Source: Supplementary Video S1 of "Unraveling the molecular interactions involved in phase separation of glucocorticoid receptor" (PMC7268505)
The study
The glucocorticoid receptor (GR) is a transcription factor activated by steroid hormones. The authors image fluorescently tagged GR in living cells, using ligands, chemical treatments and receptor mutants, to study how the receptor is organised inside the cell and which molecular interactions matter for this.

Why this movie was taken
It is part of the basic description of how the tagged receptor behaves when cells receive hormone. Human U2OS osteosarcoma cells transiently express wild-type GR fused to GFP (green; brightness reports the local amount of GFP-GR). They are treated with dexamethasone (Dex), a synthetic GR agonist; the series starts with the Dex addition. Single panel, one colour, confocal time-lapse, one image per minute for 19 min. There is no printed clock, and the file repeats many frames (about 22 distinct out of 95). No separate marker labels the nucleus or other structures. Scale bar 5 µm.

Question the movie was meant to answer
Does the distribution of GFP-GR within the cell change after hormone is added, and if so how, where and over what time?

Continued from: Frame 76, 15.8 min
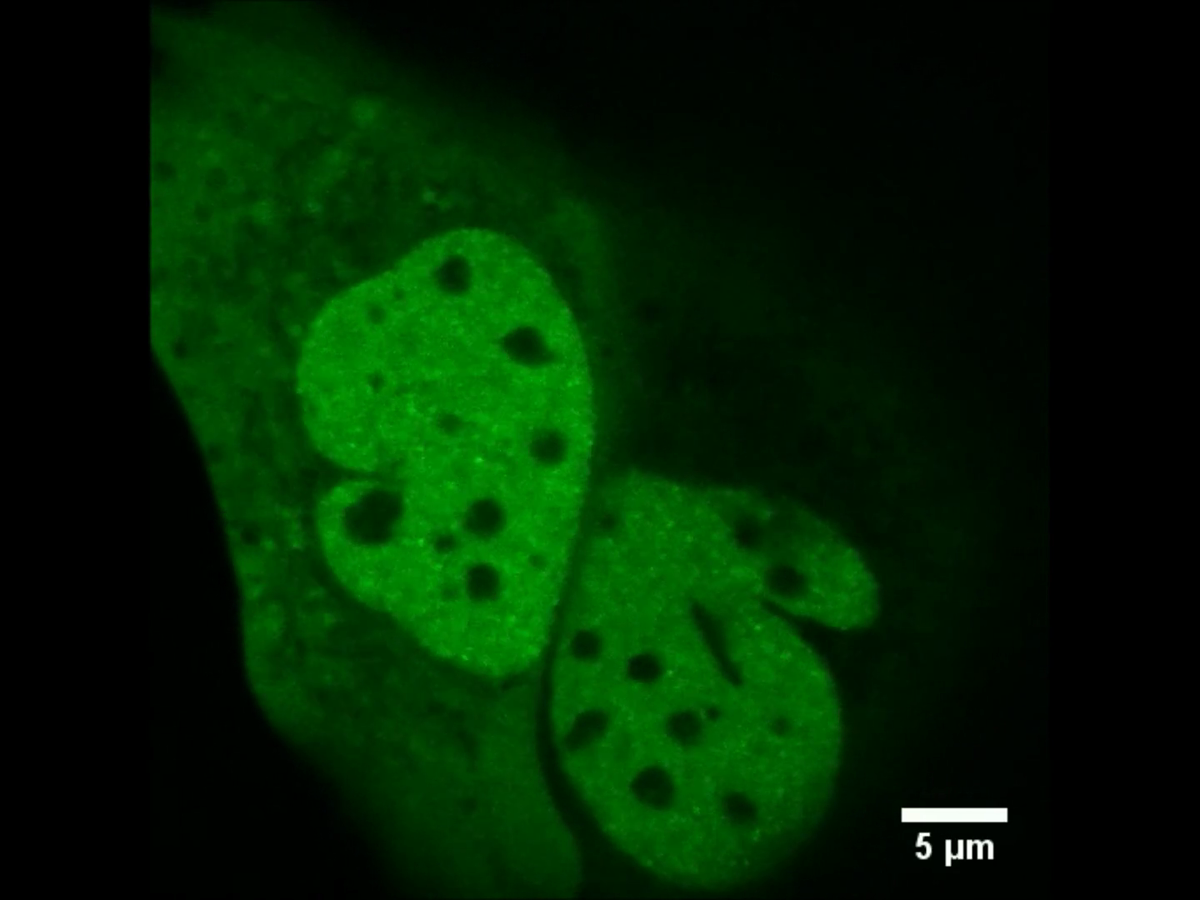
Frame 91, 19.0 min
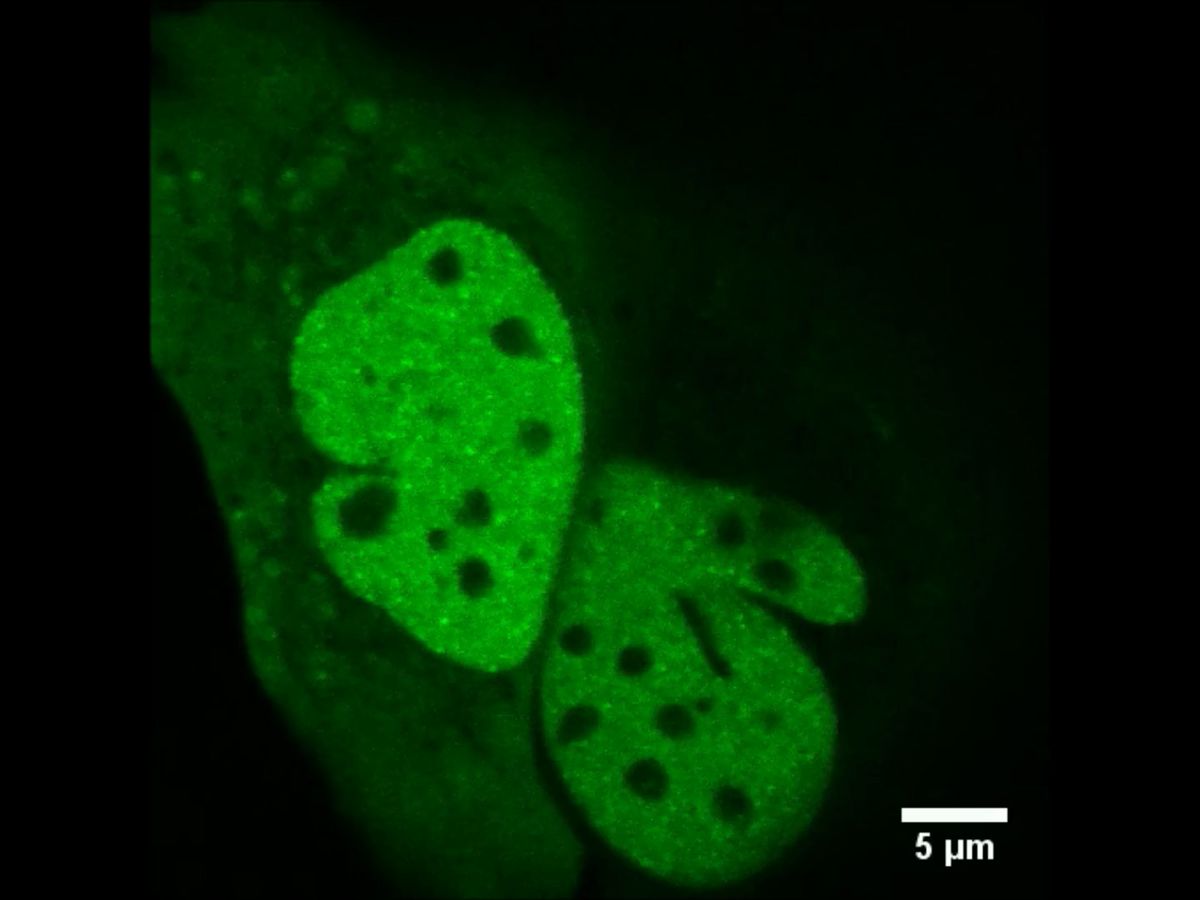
By 19 min about 60% of the GFP-GR in this plane of the brighter cell is nuclear, up from about a quarter at the start, and import has probably not finished. Its nucleoplasm is about three times as concentrated as its cytoplasm, which keeps a dim but still sizeable diffuse pool and a few unidentified bright spots. The last exposure shows an especially large step in both nuclei together, with sharper texture, so a focal or imaging change adds to it; the rise before it still supports transfer.

The neighbour's nuclear level was nearly flat from 15.8 to 18 min, so it may be nearing its limit, but its cytoplasm is still fading and its nuclear-to-cytoplasmic ratio has gone from about 5 to between 6 and 7. It has not clearly reached steady state. The brighter cell's nucleus now clearly outshines it, as expected from its larger starting pool, with no sign that nuclear uptake has saturated.

Foci now pepper both nuclei. Those in the neighbour are dimmer in absolute terms, but relative to their own nucleoplasm they are as strong and at least as dense; nucleoli stay excluded. Hormone has thus been followed by two overlapping changes: nuclear accumulation, suggested at 3.2 min and clear soon after, then fine clustering that became convincing by about 13 min. Without an untreated control, this movie alone cannot prove that dexamethasone caused them.

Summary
The glucocorticoid receptor (GR) waits for steroid in a chaperone-bound form. In other work, dexamethasone binding remodels that complex, and importins carry GR into the nucleus, where it binds chromatin and coregulators.

At 0 min the brighter cell held GFP-GR mainly in its cytoplasm, while the neighbour's compartments were nearly equal. The movie then holds this one image until 3.2 min, so the first minutes are unseen. At 3.2 min both cells' balance had shifted toward the nucleus, and from 4 min both nuclei clearly gained receptor. The neighbour's nucleus stood at twice its cytoplasm by 6.3 min. The brighter cell was matched from about 6.3 to 7.5 min and had reversed its balance by 9.5 min. Accumulation well beyond equality rules out simple equilibration and points to active import, nuclear retention or both. By 19 min the nuclear-to-cytoplasmic ratio was about 3 in the brighter cell and 6 to 7 in the neighbour, and still rising in both, although the neighbour's nuclear level was flattening. Fine nucleoplasmic foci rose above noise from about 10.5 min and were convincing in both nuclei by about 13 min. Nucleoli stayed receptor-poor throughout.

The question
Yes. After hormone addition, GFP-GR moves from cytoplasm to nucleus in both cells, beginning at an unseen point that is probably within the first 3 min or so and continuing to 19 min. Within the nucleoplasm it changes from smooth to finely punctate, outside nucleoli. The 0, 3.2, 9.5 and 19.0 min frames show the transfer; 12.7 and 19.0 min show the foci.

The movie clearly answers whether and where distribution changes. It answers timing only partly: there are two cells, no new image between 0 and 3.2 min, then one per minute, with focal shifts and no clear endpoint. Without a vehicle control it cannot prove dexamethasone was the cause, nor show whether foci bind DNA or support transcription.

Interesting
1. The streak of GFP-GR beside the largest nucleolus at 0 min fades as the compartments match, and a receptor-poor cleft appears in its place by 12.7–19 min. Its contrast follows the cytoplasm's, so an envelope fold probably brings cytoplasm near that nucleolus. In other work such folds can carry pores and associate with nucleoli [PMC9243388]. I am fairly confident of the fold, not of any transport role. Lamin and nucleoporin labels with z-stacks would test it.

2. The two cells cross equality at different times, yet from 3.2 to 18 min their nuclear-to-cytoplasmic ratios rise by nearly the same factor, a little under fourfold. Similar import per receptor from different starting balances would explain this; out-of-focus light makes the exact factor uncertain. Why the starting balances differ is unknown: expression, chaperone capacity or cell-cycle state could matter. Many cells should be compared before and after hormone, with expression and Hsp90 activity varied.

3. Foci become convincing minutes after import is visible. The neighbour has clear foci at 12.7 min at a nuclear level where the brighter cell, at 6.3 min, had almost none. A simple threshold of total nuclear receptor, or brightness aiding detection, does not fit this well; time since hormone, such as slower chromatin engagement, fits better. With two cells and changing focus my confidence is moderate. Fast imaging at matched nuclear levels, with DNA-binding mutants, would test it.

